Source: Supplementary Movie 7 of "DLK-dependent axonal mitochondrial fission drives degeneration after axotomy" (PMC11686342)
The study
The authors grow glutamatergic neurons from human iPSCs (i3Neurons, WTC11 line), cut single axons with a two-photon laser (axotomy), and follow the axon, its mitochondria and the cell body by live confocal imaging. They also test the roles of candidate signalling proteins in the response.

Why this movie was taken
It is part of the basic description of the injury response, with no drug or knockout mentioned for it. It follows the proximal part of a cut axon, the part still connected to the cell body. Red is cytoplasmic mApple, a fluorescent protein that fills the cell and so shows the shape and continuity of the axon; it does not mark mitochondria. Single panel, 12 frames, scale bar 100 µm. The printed clock runs from 00:00 to 01:50 and is labelled 'min'; as the paper analyses axons every 10 min, it most likely reads hours:minutes (0 to 110 min). No label marks the cut site or the direction of the cell body.

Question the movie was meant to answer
What, if anything, happens to the shape and continuity of the axon on the cell-body side of a cut, when, and where along its length?

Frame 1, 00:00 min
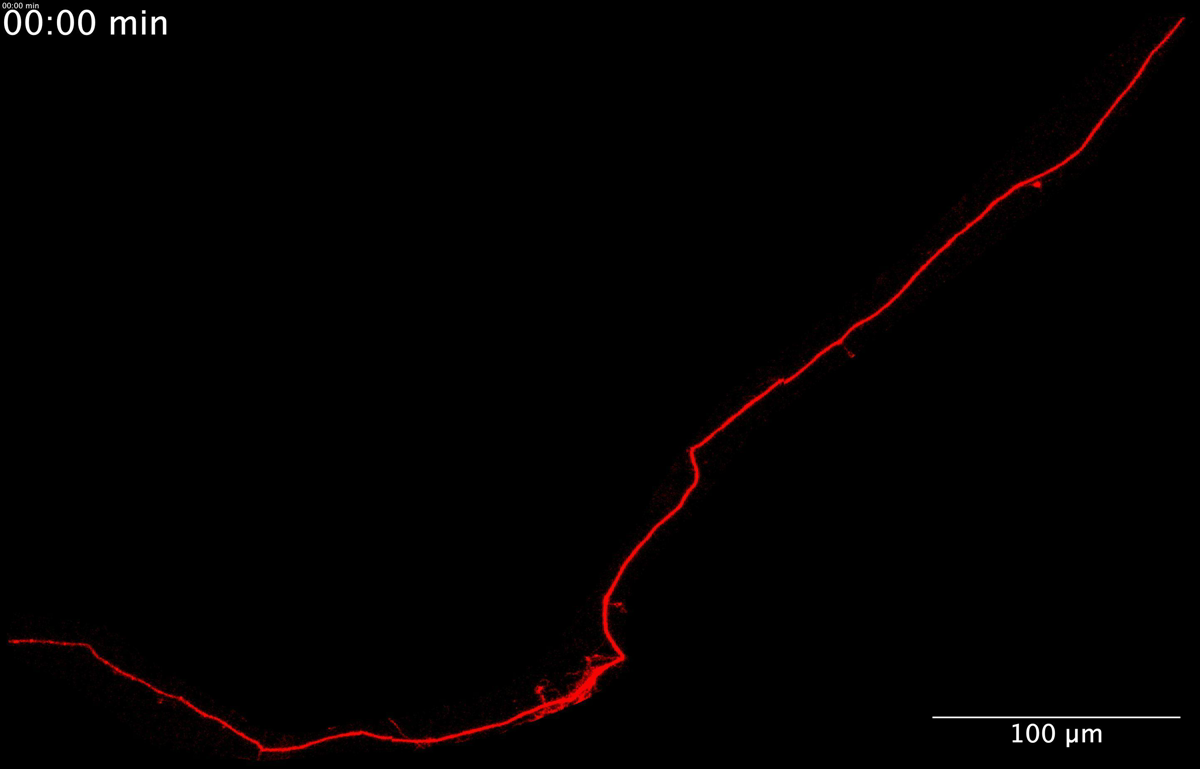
The system is the proximal axon of a human iPSC-derived glutamatergic neuron, a process only a micrometre or two wide that depends on the cell body for most of its proteins and organelles. Parallel microtubules serve as tracks for kinesin and dynein, a spectrin-actin lattice under the membrane helps maintain its calibre, and ion pumps keep cytosolic calcium low. A laser cut opens the membrane. In other neurons this lets in calcium, which can activate calpain and break down the cytoskeleton until the stump reseals. The experiment asks whether the damage stays local or whether the part still joined to the cell body also changes.

At clock zero the axon is continuous over the roughly 620 µm in view: mApple fills it as one cylinder, with no gap or large swelling. One end is thinner and dimmer. This frame alone does not locate the cut, but a companion recording of this same axon's mitochondria (Supplementary Movie 6) does help: they are already round in the outer 100 µm of the thin end and still elongated elsewhere, and that movie is described as a wave moving toward the cell body. The cut therefore probably lies beyond the thin end and the cell body beyond the other, and the response has already begun. Short side protrusions, probably filopodia or small branches, leave the shaft, and beside a sharp bend the axon spreads into a frayed, veil-like patch, probably actin-rich membrane gripping the substrate.

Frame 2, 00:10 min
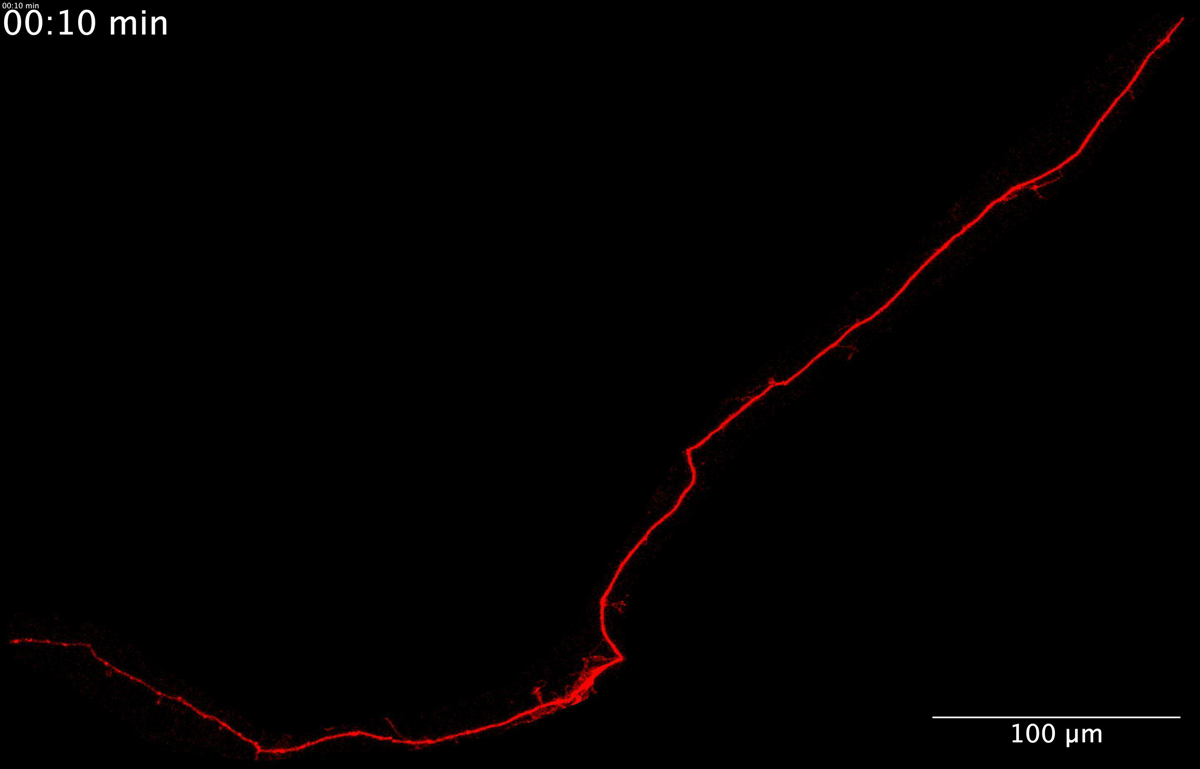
The axon is already losing cytoplasmic signal from its thin, probably cut-side end. Over these ten minutes mApple in the outer 50 µm falls by about a third, in the middle of the axon by 10 to 15 per cent, and at the far end hardly at all. A loss graded this steeply is not uniform bleaching; cytoplasm is probably leaking out, or the process is thinning, from the injured side first. The thin end also becomes visibly more uneven, its line dimming between small brighter points. The axon still has no gap, and neither end pulls back or swells into a bulb.

The membrane beside the shaft remodels. The veil near the sharp bend opens into a looser mesh with a short new spike on its outer edge, nearby side protrusions change their tips, and fine new processes and a small knob appear along the straighter stretch. Actin turnover probably drives this, since filopodia and veils can reshape within minutes while microtubule bundles hold the shaft's course. Uninjured axons do this too, so it need not be an injury response.

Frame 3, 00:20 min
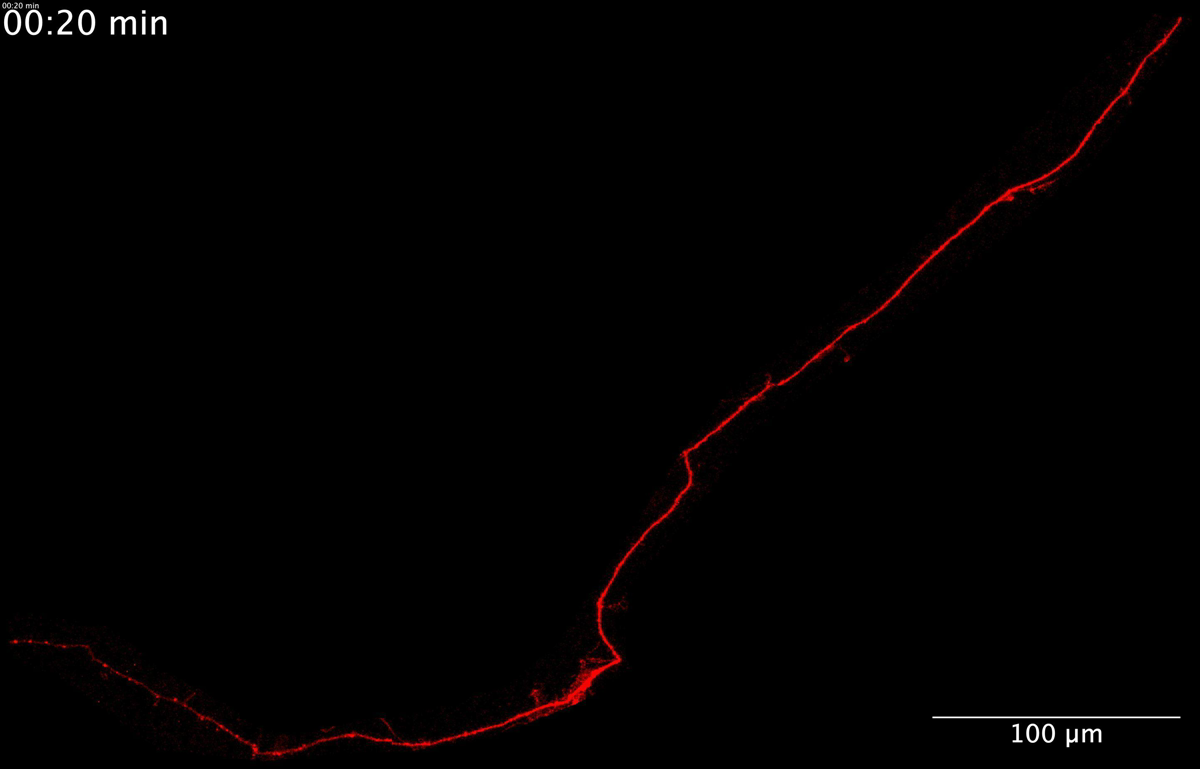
The axon is still one continuous process, but its thin end is emptying and becoming clearly uneven. mApple there has fallen to less than half its starting level while the far end keeps about 90 per cent. It now shows as small bright points joined by much fainter links. The points themselves have dimmed too, so cytoplasm is not simply being gathered into growing varicosities; it is being lost, faster from the links than from the points. The companion recording of the same axon (Supplementary Movie 6) puts round mitochondria at these points, so they may be places where an organelle holds the axon open, or partly mitochondrial label showing through.

The thicker shaft keeps its course and shows only a slightly rougher outline, with no clear swellings. Between 00:10 and 00:20 the companion recording shows the elongated mitochondria along most of this shaft breaking into short pieces, so mitochondrial fragmentation has outrun the loss of axon shape. Side processes keep remodelling: the knob at the step extends into a small hook, a neighbouring protrusion gathers into a rounded tip on a faint stalk, and the veil loses some fine mesh. Neither end has retracted.

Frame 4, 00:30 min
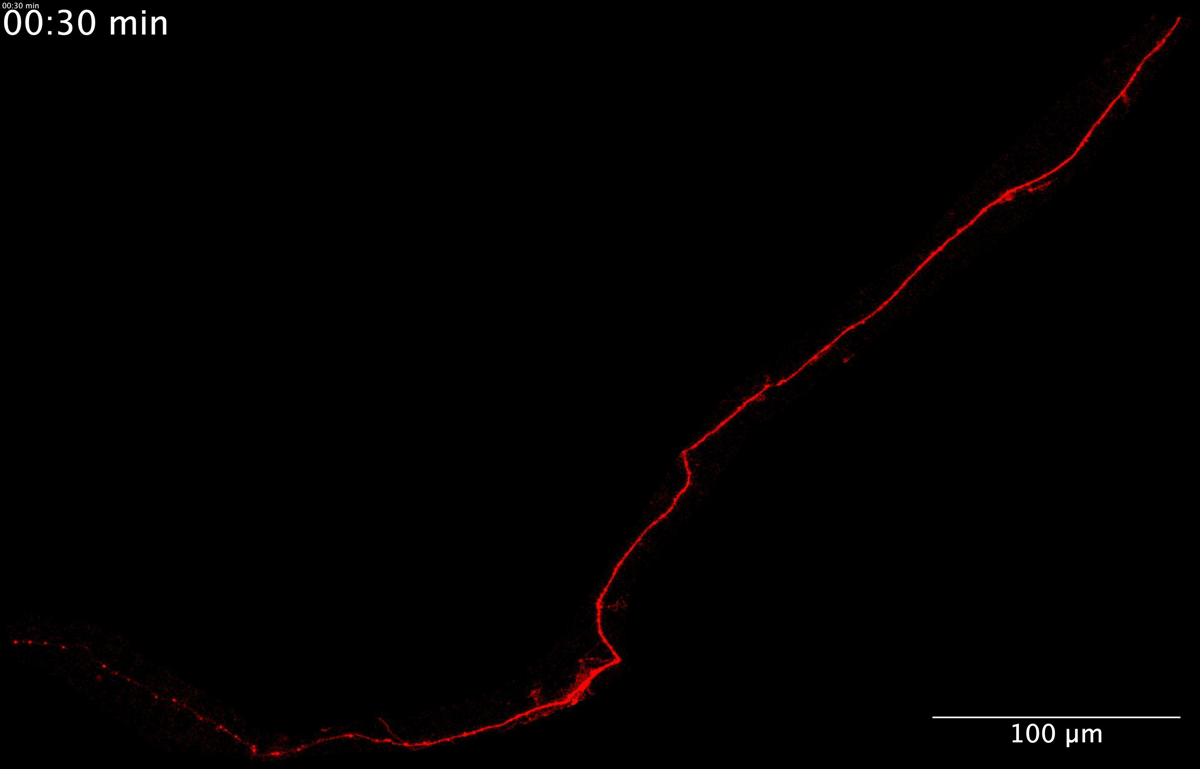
The thin end of the axon is now clearly broken into dots, and the change is strongest there. Over its outer stretch, about 115 µm up to the bend where the axon thickens, mApple sits in separate bright dots, and about half the length has links near background. This stretch has lost about 70 per cent of its signal while the far end keeps over 80 per cent, so neither noise nor uniform bleaching explains it. The dots have dimmed as well, so cytoplasm is probably leaving this stretch rather than being squeezed into varicosities. Very thin links can fall below detection, so the dark gaps do not yet prove the axon has broken into pieces. The loss has also started just past the bend, where the line is thinner and fainter.

The thicker shaft stays continuous past the sharp bend and veil, but it becomes slightly knotty along most of its length, with a small bulge beside the step. The knots match the short, newly fragmented mitochondria in the companion recording (Supplementary Movie 6). The hook at the step shortens and the round-tipped protrusion dims, whereas the veil mostly persists. Neither end has retracted.

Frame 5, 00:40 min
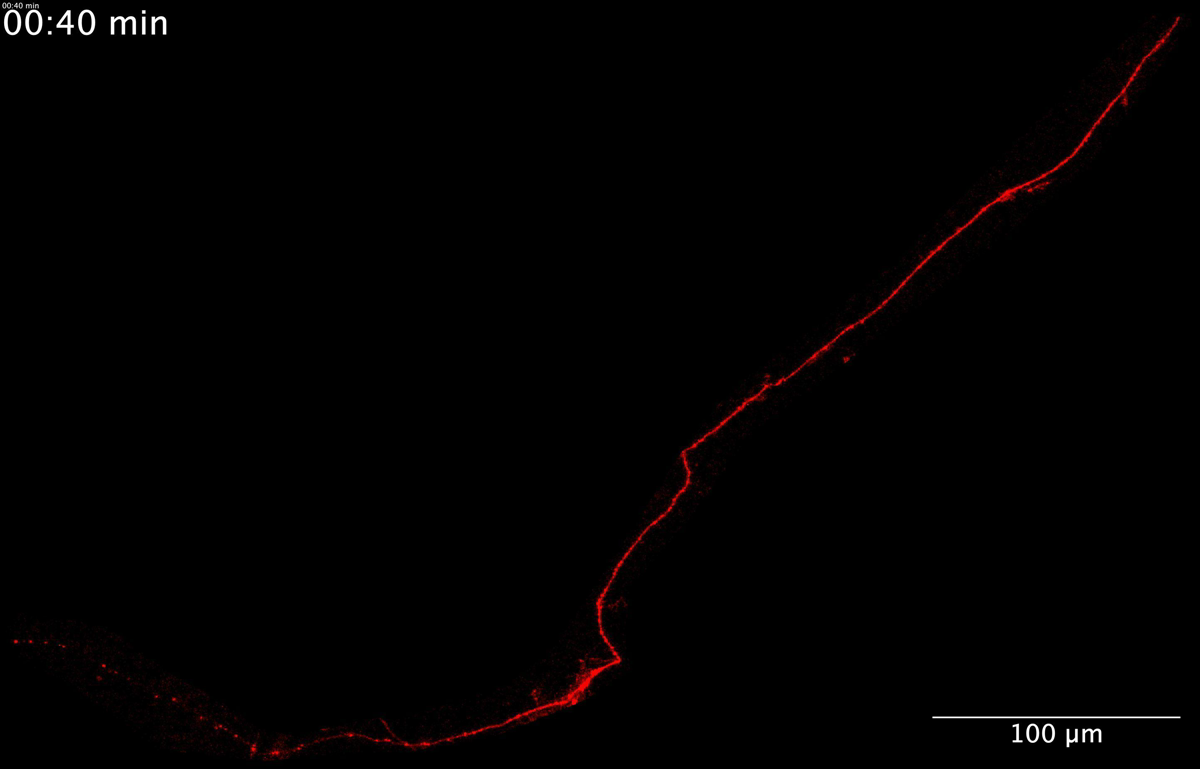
Loss of the axon's cytoplasmic signal has now passed the bend that bounded the thin end. Over the next 50 µm mApple is down to about a third of its start, and in the taper beyond that to about half, while the far end keeps about three quarters. The line past the bend is still visible but thin. The order runs inward from the thin end, toward the probable cell-body side, which fits an injury response spreading along the axon.

Between the sharp bend by the veil and the next kink, and on along the straighter stretch, the shaft looks finely knotty. The knots are small and closely spaced, sit where the companion recording (Supplementary Movie 6) shows fragmented mitochondria, and remain joined by mApple, so the shaft is not broken. They may be organelles bulging a slightly thinned axon, or mitochondrial label showing through as cytoplasm fades. In the thin end, links fade further and smaller dots dim, but the rest hold their places, so this stretch is not retracting. The thick, veil-bearing core stays smoother, perhaps protected by its greater volume or adhesion. The veil and nearby fine processes thin out, probably through actin loss or withdrawal, or simply dimming.

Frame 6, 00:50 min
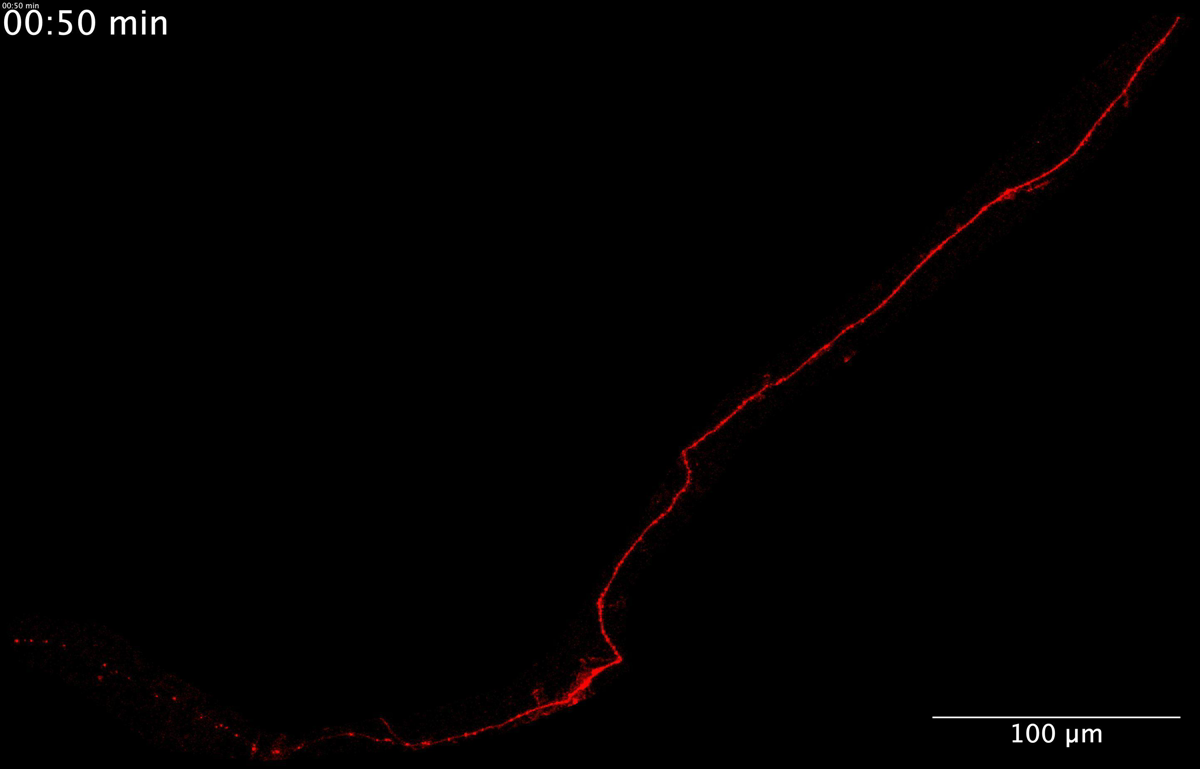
The thin end of the axon has nearly finished emptying, and the loss continues just past it. mApple in the thin end settles at under a fifth of its start, as a row of separate dots in their earlier places. Beyond the bend the line drops to about a quarter and the first real gaps open in it, while the taper toward the veil falls to about 40 per cent. No link refills, so nothing suggests supply from the cell body is restoring this stretch.

The thicker shaft changes slowly. Between the sharp bend and the next kink mApple shows slightly more distinct, closely spaced knots, and fine knots show where the veil-bearing stretch tapers toward the thin end, so the protection suggested for that stretch is clearest in its thick core. The knots dim rather than brighten, which argues against cytoplasm collecting in them. They remain joined, so the shaft is still continuous. The veil and its stalked neighbour persist, and the stalk is if anything clearer, which weakens the earlier idea that these processes were being withdrawn and favours fluctuating signal or ordinary actin turnover.

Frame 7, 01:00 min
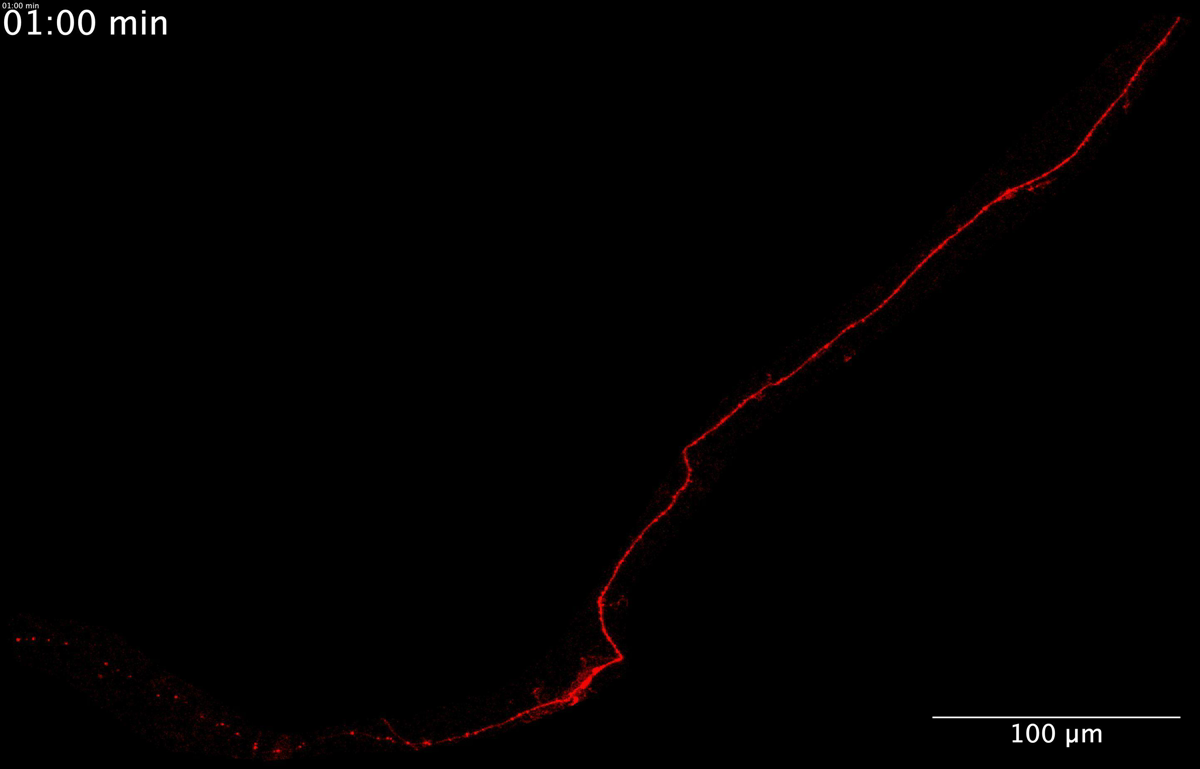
The dotted part of the axon keeps extending inward. Past the bend, mApple formed a faint line ten minutes ago; nearly a third of that stretch is now close to background, leaving separate dots with barely visible links. The taper toward the veil also carries a few more distinct swellings. The dots do not gain what the links lose, so cytoplasm is probably draining out of this stretch, and the remaining dots mark where round mitochondria lie in the companion recording (Supplementary Movie 6).

The thicker shaft shows no matching advance. Its signal is essentially unchanged over these ten minutes, its fine knots between the sharp bend and the next kink are no stronger, and it stays continuous. That contrast, two parts of one axon imaged together, again speaks against bleaching. Beside the shaft, a small process under the veil becomes clearer again and a side process near the sharp bend forms a loop, so membrane remodelling probably continues. The thin end still shows neither retraction nor refilling.

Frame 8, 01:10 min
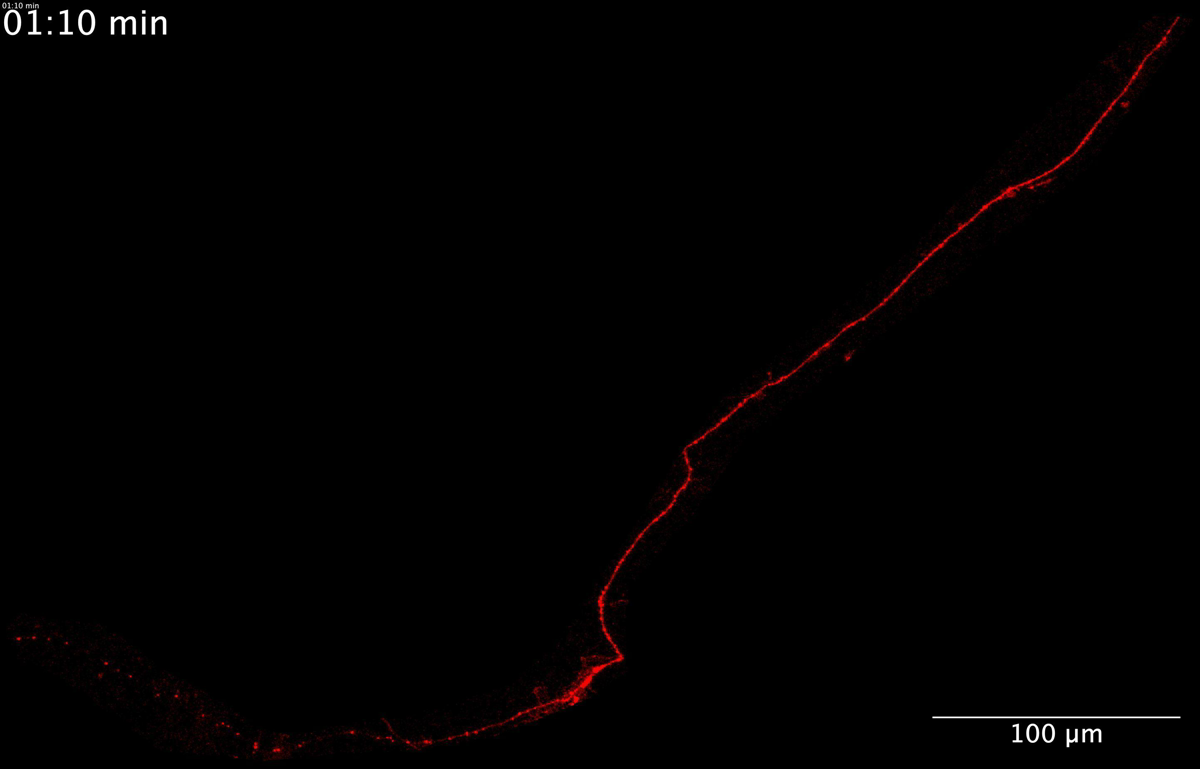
The axon's shape change slows here. In the thin end and the stretch emptied by 01:00, mApple stays in separate dots in nearly the same places, with links barely visible, so that inward extension was not a one-frame flicker. The main continuing loss is in the taper between the bend and the veil, where the line dims by up to about a quarter, so the edge of the loss is now approaching the thick core. Dots that neither merge nor drift are probably pinned by adhesion or by local cytoskeleton remnants, and the mitochondria they coincide with in the companion recording (Supplementary Movie 6) are stationary too.

The thicker shaft remains continuous. Its knots between the sharp bend and the next kink look at most slightly crisper, within the flicker between frames. Beside it the process under the veil is fainter, the fine strand that has joined the veil's upper edge to the sharp bend from the start becomes a little easier to see, and the looped side process flattens into a short spike. These small changes are near the noise, though some actin turnover probably continues. Neither end retracts.

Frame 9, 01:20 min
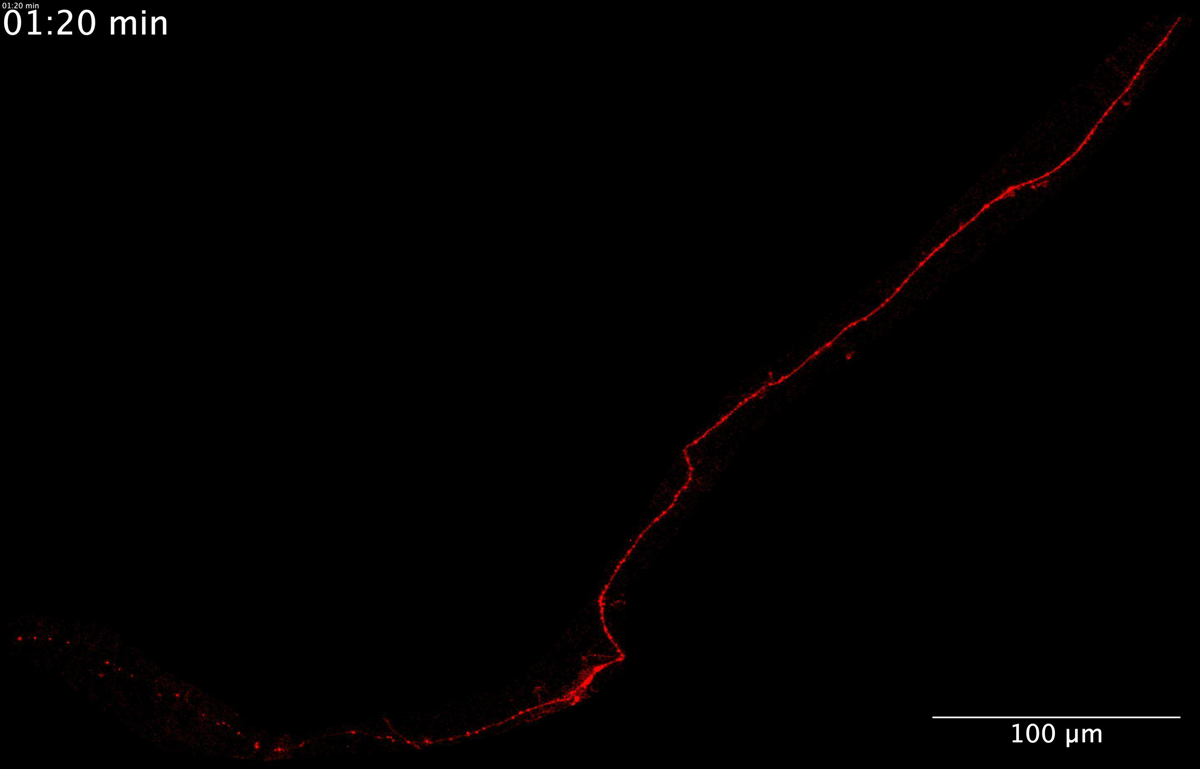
Loss now resumes in the thicker shaft, after two steps with little change there. Between the sharp bend and the next kink, mApple falls to just under half its starting level and shows as more discrete knots with narrower, dimmer links, and the straighter stretch just beyond the kink shows a milder version. The far end, still above 60 per cent, does not change, so this is not a field-wide focus or brightness step. The links remain visible, so this part is still continuous. The knots sharpen in place where the companion recording (Supplementary Movie 6) shows small, stationary mitochondria, so the axon is probably thinning around organelles as it loses cytoplasm, with the spectrin-actin lattice or microtubules possibly weakening too. Moving cargo would not give this fixed pattern.

The thin end holds its row of separate dots, some fainter, with no refilling or retraction. The veil keeps its thick core and upper strand while the small process on its lower side curls, and the nearby spike breaks into faint spots, consistent with continuing actin turnover.

